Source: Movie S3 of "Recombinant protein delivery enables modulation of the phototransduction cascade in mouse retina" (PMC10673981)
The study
The authors make recombinant human GCAP1, a calcium-sensing protein that regulates the retinal guanylate cyclase GC1, and apply it free or packed in liposomes to cultured cells and mouse retina, to test protein delivery.

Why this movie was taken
It is part of the cell-culture tests, and shows the free protein, without liposomes. The cells are live HEK293 of the stable mGFP line, which expresses an eGFP-GC1 fusion that marks membranes (green). They were incubated with 100 µl of 104 µM free wild-type GCAP1 tagged with the far-red dye CF640R (red). The medium contains phenol red, which the authors say gives diffuse red background. Confocal microscope, 40x objective; single panel with both channels merged. Snapshots every 30 min; the caption says 6 h, but the file has 17 frames, so the exact span is unsure. No clock is printed. Scale bar 30 µm.

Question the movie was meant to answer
Where does the red-labelled free protein go relative to the green cells over several hours?

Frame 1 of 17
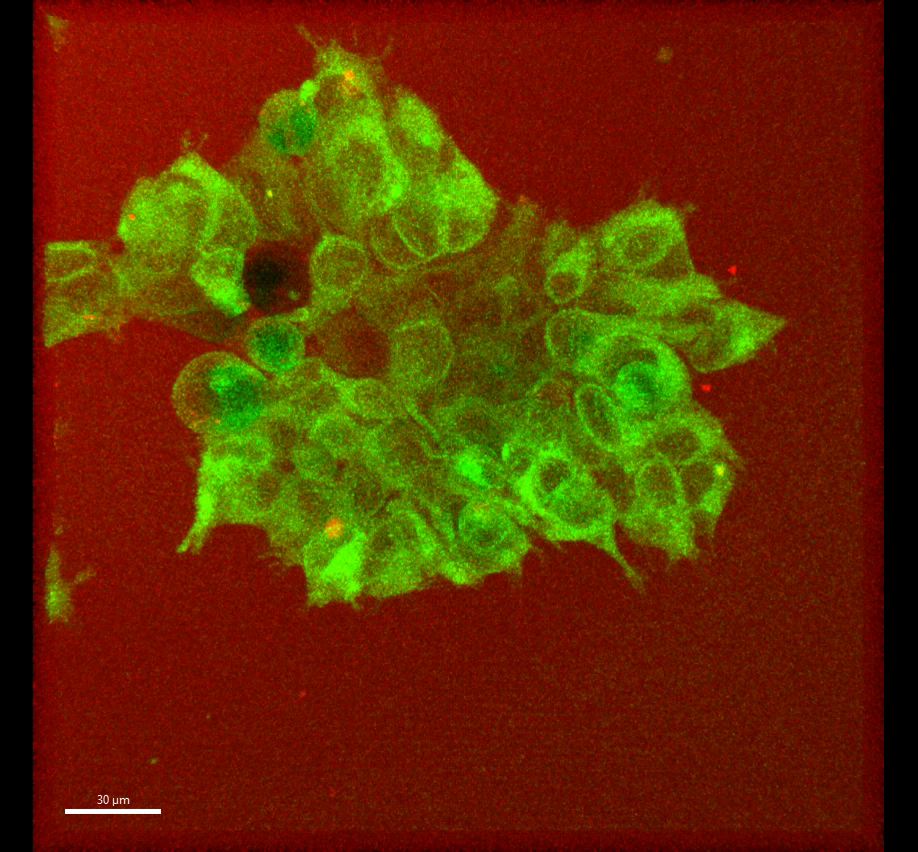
These HEK293 cells form a compact, adherent colony, and their eGFP-GC1 marks the membranes on which the cyclase is made and displayed. The fusion outlines cell borders and fine edge protrusions, and many cells also show rings that fit the nuclear envelope and surrounding ER, where an overexpressed transmembrane protein often accumulates. Brightness varies between neighbours, so expression is uneven.

In photoreceptors, GCAP1 binds the cytosolic part of GC1, stimulating cGMP synthesis when calcium falls and restraining it when calcium is high. Here GCAP1 starts on the wrong side of the membrane. A folded protein of about 23 kDa should not diffuse across the bilayer, so entry would probably need endocytosis, and reaching GC1's regulatory face would then need escape from the endosome.

At this first time point, the far-red signal is mostly diffuse in the medium, where phenol red contributes too. Several rounded cells have interiors low in this signal, suggesting they exclude it. A few compact spots lie on or in cells, possibly early uptake or surface-bound protein, but similar specks away from the colony suggest aggregates. Faint far-red signal over flatter cells may come from medium above or below them, so it does not establish entry.

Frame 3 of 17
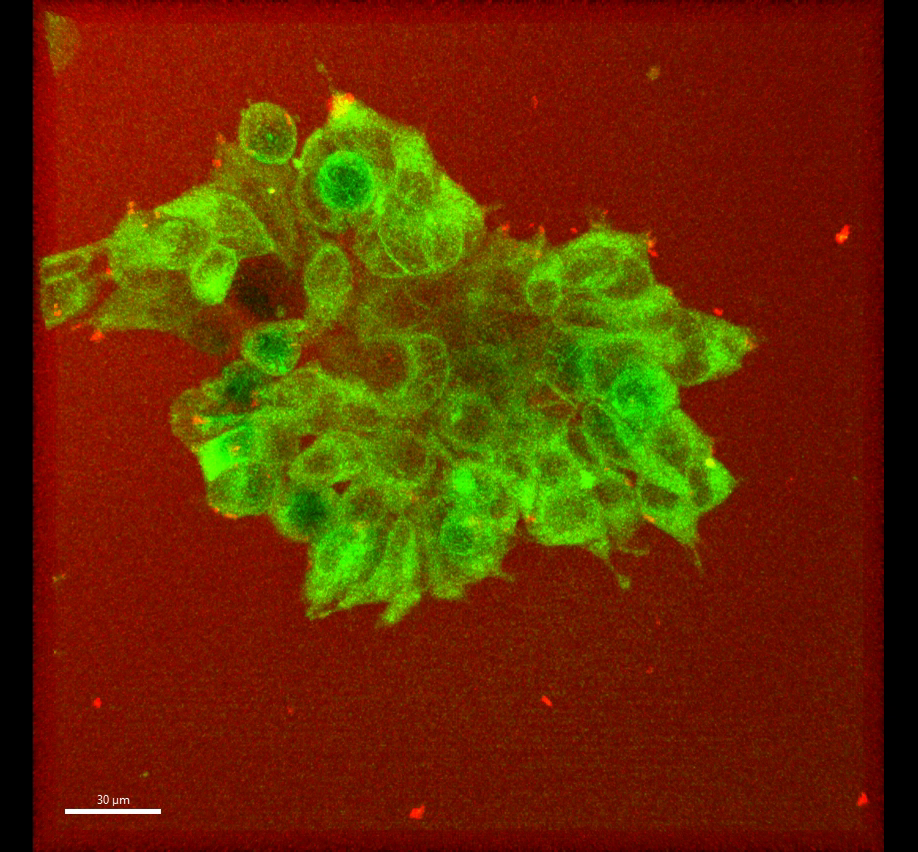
The tagged GCAP1 is collecting as discrete particles, many of them caught at the colony's exposed margin, rather than spreading through the cytoplasm. Over about an hour, far-red spots multiply along free cell edges and protrusion tips, and a patch enlarges at the colony's upper tip. Larger specks also appear on cell-free areas, which strengthens the aggregate reading: clusters probably settle and stick to membrane or matrix. In the study's free-dye movie, made with the cytosolic-GFP line, almost no such particles form, so the clusters probably need the protein and not just the dye. Outer cells would meet more of them than cells packed inside. A few spots fall within cell outlines at the left margin, but could be surface-bound or endocytosed; none shows that GCAP1 has reached the cytosol.

The colony is already drawing in: its footprint shrinks by about a tenth as cells shift contacts and pull back protrusions. One cell in the upper colony rounds up by the second time point and remains round, perhaps for mitosis, though no chromosome marker confirms this. Its interior is low in far-red signal, as expected if a taller cell displaces more labelled medium and still excludes the protein.

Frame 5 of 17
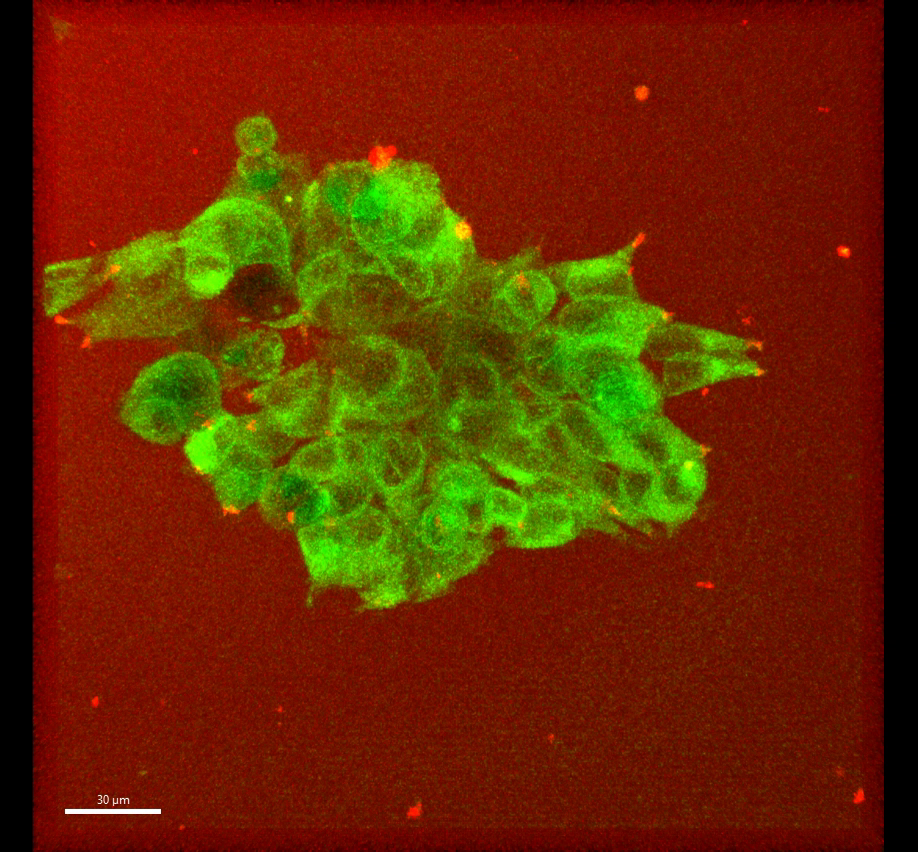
The exposed cells keep gathering GCAP1 particles at their surfaces, while the cytoplasm shows no general far-red rise. On the upper lobe's flank, a cluster about 6 µm wide sits just outside the membrane signal halfway through this hour, then overlaps it by the end. That order fits capture from the medium followed by membrane wrapping, though a cell edge sliding over or under the cluster would look the same. A small eGFP-positive body lying free of the colony, probably a cell fragment, becomes strongly far-red in the same hour, so GCAP1 clusters can also load onto material no cell is taking up. A spot also lies within the outline of a rounded cell near the upper right margin, but its depth is unknown.

The colony's footprint shrinks by another tenth. The upper tip and lower tails retract, while the right tip becomes two points, each carrying a particle. Retraction could concentrate bound clusters. The rounded upper cell gives way to two adjacent round profiles, supporting but not proving division. Another rounded cell enlarges at the left margin.

A cell-sized gap in the left colony stays dark in both signals, probably a cell with little GC1 fusion that still excludes the protein.

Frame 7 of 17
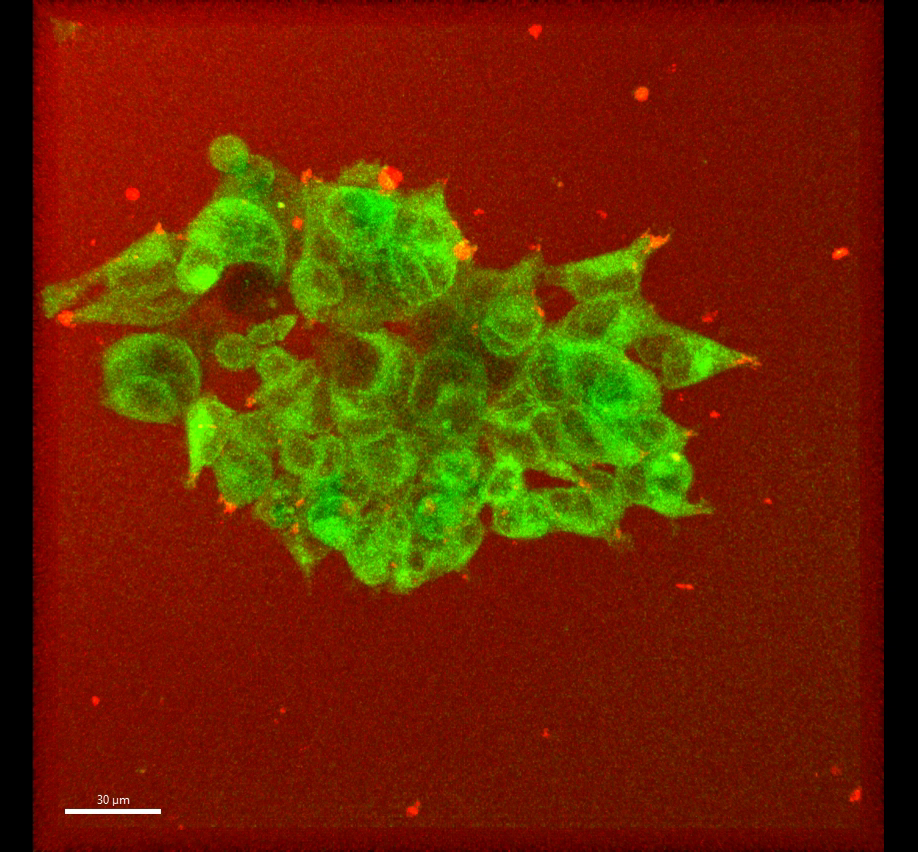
The cells are still holding GCAP1 as particles at their edges, with no visible spread into the cytoplasm. The patch at the upper right protrusion tip grows, and the two points of the right tip merge into one that carries their particles together, so protrusion movements probably gather bound clusters.

Two earlier candidates for uptake now look weaker. The spot within the rounded cell near the upper right shifts to that cell's edge within half an hour and stays near there, which suits surface attachment better. The cluster on the upper lobe's flank also remains at the margin. Spots in a round cell of the lower colony persist throughout and remain candidates for endocytosis, though their depth is unresolved.

As neighbours pull apart, gaps open and show far-red at about the level of the medium, while adjacent cell interiors stay lower, supporting exclusion of soluble protein. Small rounded bodies beside the left gap could be blebs, or fragments of a stressed cell.

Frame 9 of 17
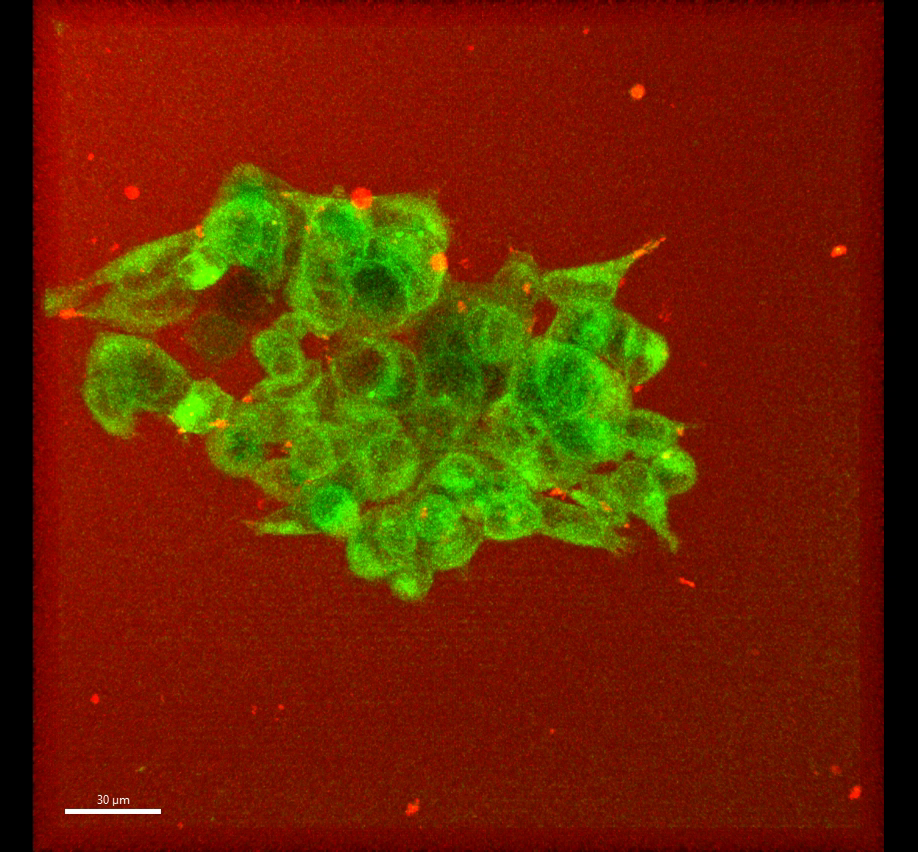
The colony is compacting, and its cells carry GCAP1 particles with them. As the upper lobe shifts toward the left, its top and flank clusters travel along, while several particles on cell-free areas stay put; the lobe's clusters are therefore probably attached to cells. The flank cluster overlaps the edge membrane more and looks rounder, which fits partial wrapping but does not prove internalization.

The upper right protrusion narrows to a thin strand with GCAP1 along it. The right tip holds its point for half an hour, then retracts abruptly, and its end particles are no longer there, so some binding may be loose. Another cluster lodges where the lower right gap closes. One lower-colony spot persists, still a candidate for endocytosis.

A large round area in the upper lobe becomes low in both signals; a vacuole filled with labelled medium should not look like that. The small bodies beside the left gap now form larger, cell-like profiles, so my fragment reading looks less likely.

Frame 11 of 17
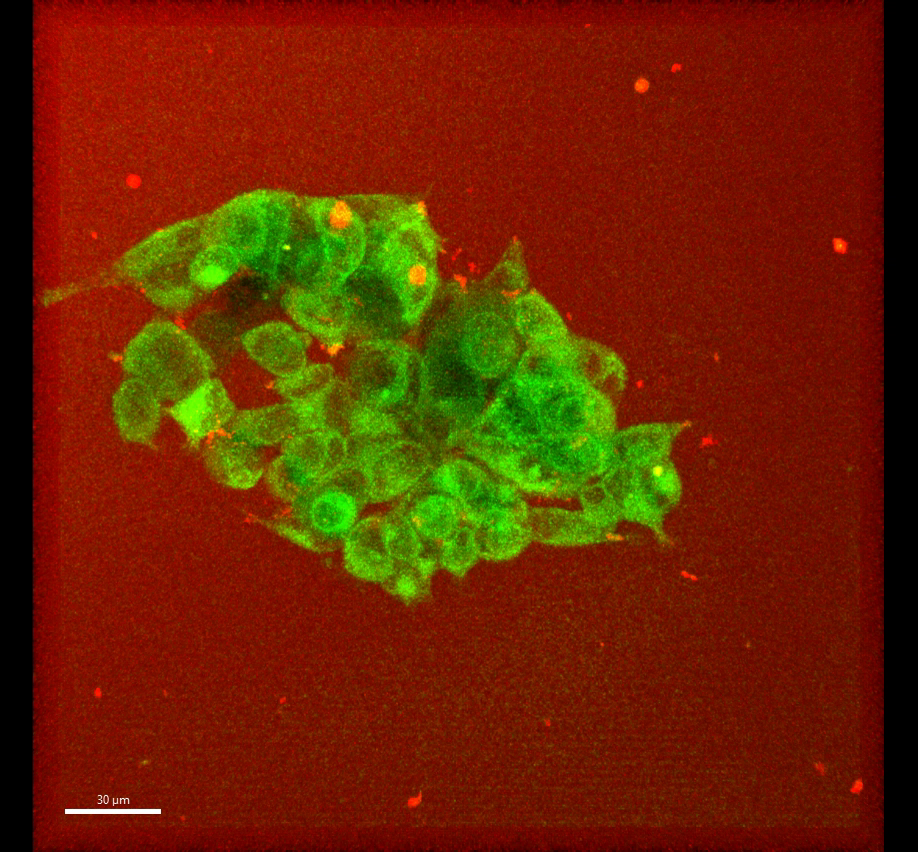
The upper lobe's cells have now drawn their two large GCAP1 clusters inward. Both sat on the margin, overlap the lobe after the first half hour, and now have their centres about 6–7 µm inside the free edge. Engulfment would fit, but the clusters are about 6 and 8 µm wide, far too large for ordinary endocytic vesicles; uptake would need something like phagocytosis. HEK293-type cells can take in yeast spores about 3 µm across (PMC9381800), so it is possible but demanding. Carriage across the cell surface, or a cell edge spreading past them, could equally explain it without depth information. Their mixed far-red and eGFP signal does not settle it, because an eGFP-positive fragment far from the colony looks similarly mixed.

Protein at thin processes is less stably held. The upper right strand retracts within half an hour, leaving only small spots nearby, and the left tail thins and loses its tip particle. A new pointed protrusion carries a spot at its tip, then shows much less.

At the left margin, one broad profile becomes two, by division or separation of overlapping cells. The dim central cell expands, its interior still low in far-red, so there is no sign of general cytosolic entry.

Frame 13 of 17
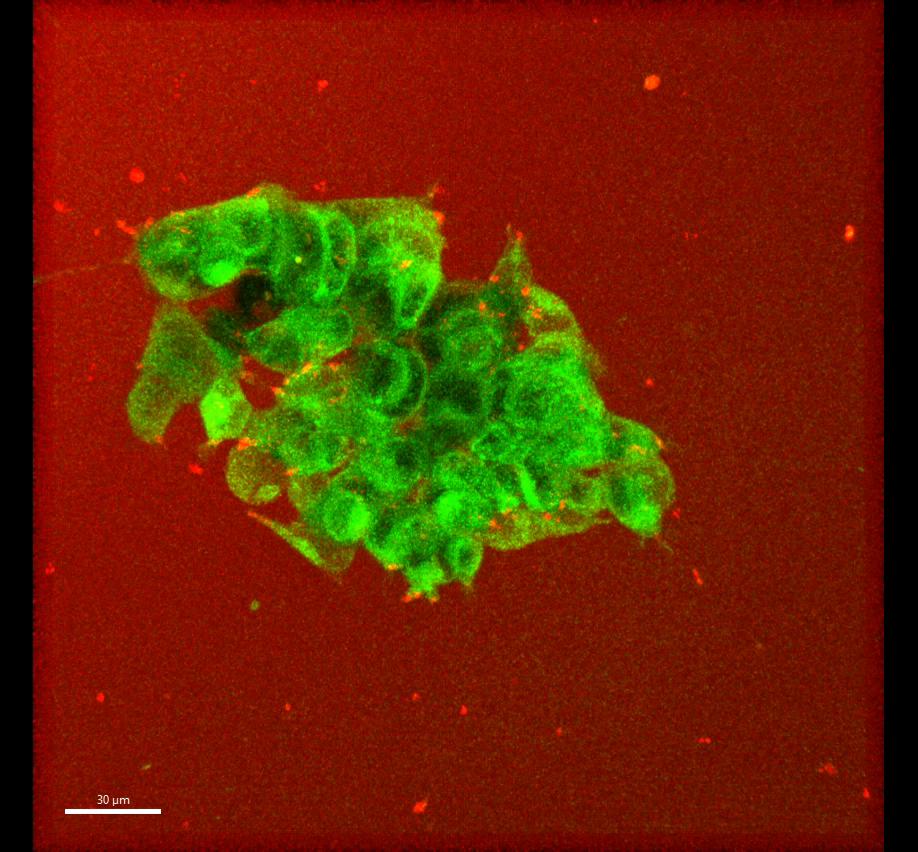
The cells' exclusion of soluble GCAP1 becomes plain, because far-red signal within the colony drops sharply while the medium stays level. The typical signal inside the outline falls from about 0.7 to 0.5 of the medium's, mostly in the second half hour, and the darkest interiors hold about a fifth. Particles on cell-free areas stay sharp and bright, so the cells have probably risen or thickened until the optical section passes through their bodies with little medium sampled above or below.

Fine GCAP1 puncta, about 1–2 µm wide, now stand out within these dark interiors, including the cell beneath the upper right point. They are better candidates for endocytosis than the large clusters, although a folded surface could still carry some, and they may have been hidden by haze before.

The upper lobe's two large clusters shrink over the first half hour, and by the end only faint specks and a short streak remain. Bleaching is unlikely, as off-cell particles keep their brightness. Because the loss comes as the interiors darken, the clusters probably left the section as cells thickened; break-up or processing is possible but less favoured.

The colony's footprint shrinks more slowly, by about 4%. The left end of the upper lobe rounds up, leaving its tail as a thread, the right tip retracts, and particles line the shrinking left gap. The two left-margin profiles become one continuous outline, so overlapping neighbours now fit better than division.

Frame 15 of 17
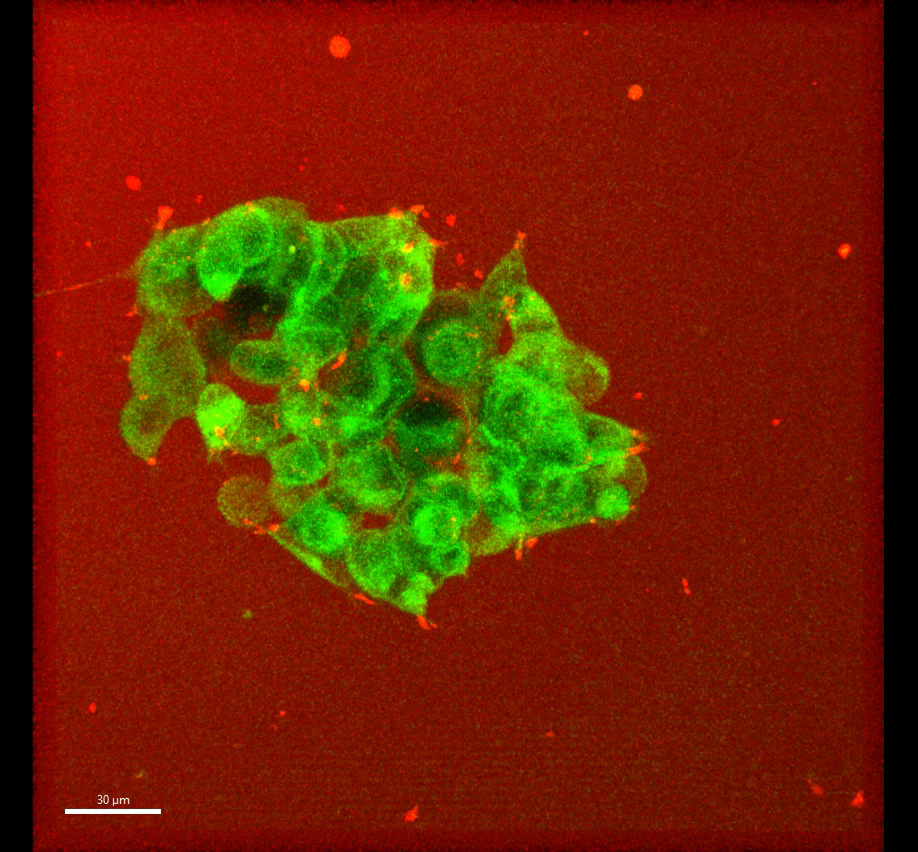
Some cells now hold GCAP1 in small puncta within otherwise dark interiors, still with no general rise in the cytoplasm. Beneath the upper right protrusion, a rounded cell is rimmed by medium halfway through this hour, and several puncta about 1–3 µm wide lie inside its outline. The brightest exceed the medium itself, while the cell body around them stays well below it; similar spots remain there at the end. This is the movie's best evidence so far for endocytosis, though spots on the cell's upper or lower face cannot be ruled out. Interiors elsewhere regain part of their far-red haze, so cell height relative to the section is still changing.

Particles also gather at edges. Spots beside the upper right protrusion merge within half an hour and then stay next to a small gap. On the lower right edge, separate spots within the outline merge, but the cluster then lies outside as the edge recedes. Those were probably surface-bound, a warning against reading overlap as uptake.

The upper lobe's right corner gains clusters late, with more particles just outside. One on the flank is blurred and lies within a few micrometres of the lost flank cluster's place in the lobe, so return to the section is as likely as fresh capture.

Two central cells become more sharply rounded as contacts loosen. Far-red signal fills the narrow spaces around them while at least one interior stays very low, consistent with medium penetrating between cells but not into them. A rounded bulge on the right flank could be a bleb or a displaced cell.

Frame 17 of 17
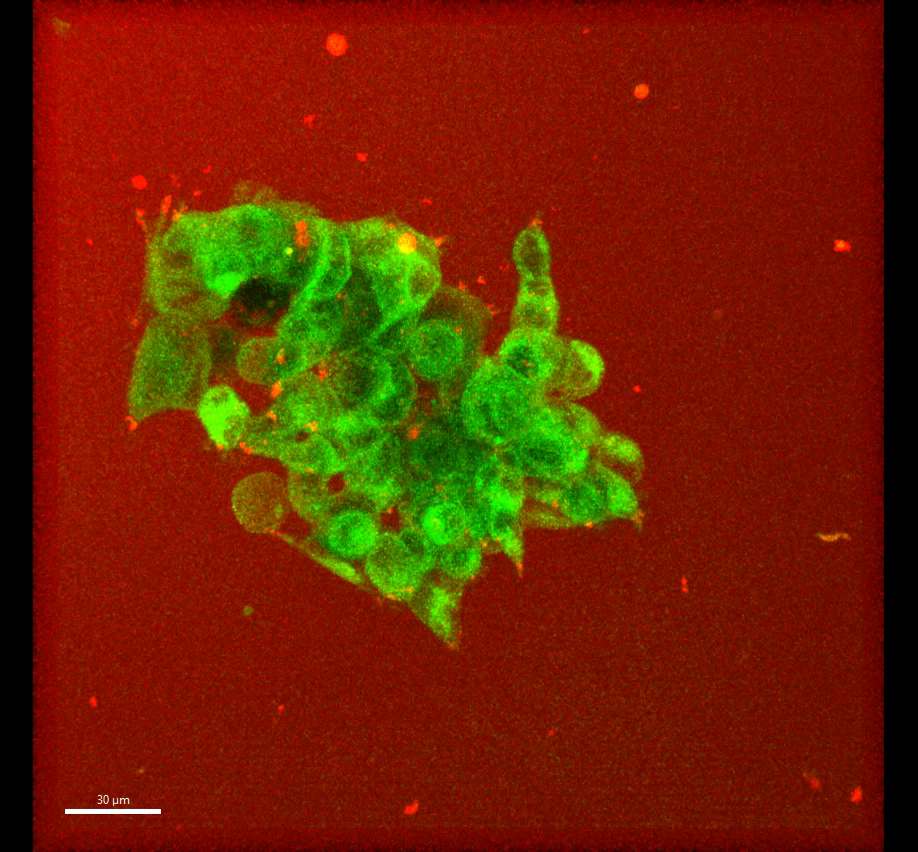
By the last frame the cells carry GCAP1 as coarse clusters and scattered small puncta, but no cytoplasm visibly fills with it. At the upper lobe's right corner, a blurred spot sharpens within half an hour into one round cluster 6–7 µm wide. Its size and brightness match the flank cluster that faded about 6 h in, and it lies within several micrometres of that cluster's place relative to a bright eGFP speck in the lobe. It is therefore probably the same cluster back in the optical section, carried by these cells for over 6 h and not broken down. A second, two-part cluster to its left looks like the lobe's top cluster did as it faded, and may be that one returning. Either could still lie on the cell or inside it.

Remodelling still redistributes bound protein, although the colony's footprint is now nearly constant. The left thread breaks, leaving a fragment that then disappears. The upper right point becomes a narrow column of cells as its particle cluster disperses, and the right tip loses its particles. Particles line the left gap. The right-flank bulge persists with a bright membrane crescent, so a displaced cell now fits better than a bleb.

The cell by the left gap stays very dark, while the dark central one is replaced by membrane signal, probably as neighbours overlap it. Overall, free GCAP1 mostly stays in the medium or in particles at cell surfaces and junctions. Small puncta in dark interiors make some endocytosis likely, but delivery to GC1's cytosolic face is not shown.

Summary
GCAP1 normally regulates GC1 from the cytosol, but here the free protein starts outside HEK293 cells whose eGFP-GC1 marks membranes. An intact bilayer should block a folded protein of this size, leaving endocytosis as the likely route in. At the start, far-red signal is mainly diffuse in the medium, with few particles. By about 1–2 h (frames 3–5), particles collect at free edges and protrusion tips, and also on cell-free areas, so GCAP1 probably aggregates. Around 4–5 h (frames 9–11), two clusters 6–8 µm wide move with the upper lobe and then lie inside its outline. By 6 h (frame 13) both have faded from view, but a cluster matching one of them is back in frames 16–17, so they probably left the optical section and were not consumed. As they fade, cell interiors fall well below the medium in far-red, and fine puncta become visible within them. By the last frame, nominally 8 h although the caption says 6 h, coarse clusters sit at edges, junctions and within some outlines. The colony's footprint shrinks by about 40%, mostly in the first 5 h, and then nearly stops.

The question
Most free GCAP1 stays in the medium, and what associates with cells is particulate, mostly at their surfaces, free edges and junctions. The movie answers this partly. Accumulation at cell borders is clear from frames 3–5 and persists to frame 17. There is no visible general cytosolic rise: in frames 13–17 the darkest interiors hold only about a fifth to a quarter of the medium's signal. Puncta inside dark cell bodies, best seen in the rounded cell beneath the upper right protrusion in frame 14, make some endocytosis likely, but without depth information a surface position cannot be excluded. The large clusters' position, on or in the cells, is unresolved. Nothing shows GCAP1 reaching GC1's cytosolic face. In other work, GCAP1 made inside HEK293 cells with RetGC1 follows the cyclase, mostly in the ER (PMC7939455), so cytosolic delivery here should label the eGFP-GC1 membranes; no clear labelling of that kind appears, though haze, phenol red or channel crosstalk could hide or mimic a weak one. In the study's companion movies, free GCAP1 on cytosolic-GFP cells also gives particles mainly outside cells, while liposomal GCAP1 on this membrane-GFP line gives many more puncta within outlines, over a nominally longer 24 h.

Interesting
First, particles favour protrusion tips and shrinking gaps. Exposed adhesive membrane or deposited matrix might capture them, or retraction might gather them. Free dye in a companion movie forms almost no particles, which points to the protein, though that movie used another cell line. I am confident of the pattern, not the cause. Labelled inert protein and adhesion or matrix markers on this line would test it.

Second, the colony contracts from the first hour, losing about 7–10% of its footprint per hour until about 5 h, and its cells round up. Increased contractility, stress from imaging or medium, or a response to GCAP1 could explain this. The contraction is clear, but its cause is unknown. Untreated colonies imaged identically, with viability dyes and a myosin inhibitor, would separate these.

Third, the cells may sort GCAP1 by size: 1–3 µm puncta appear within dark interiors, while clusters 6–8 µm wide ride along for hours without visible breakdown. Small aggregates may be endocytosed and large ones only held at the surface, but haze could have hidden the small puncta earlier. My confidence is moderate for the puncta and low for the sorting. Z-stacks with a surface quencher, lysosome markers and endocytosis inhibitors would test it.

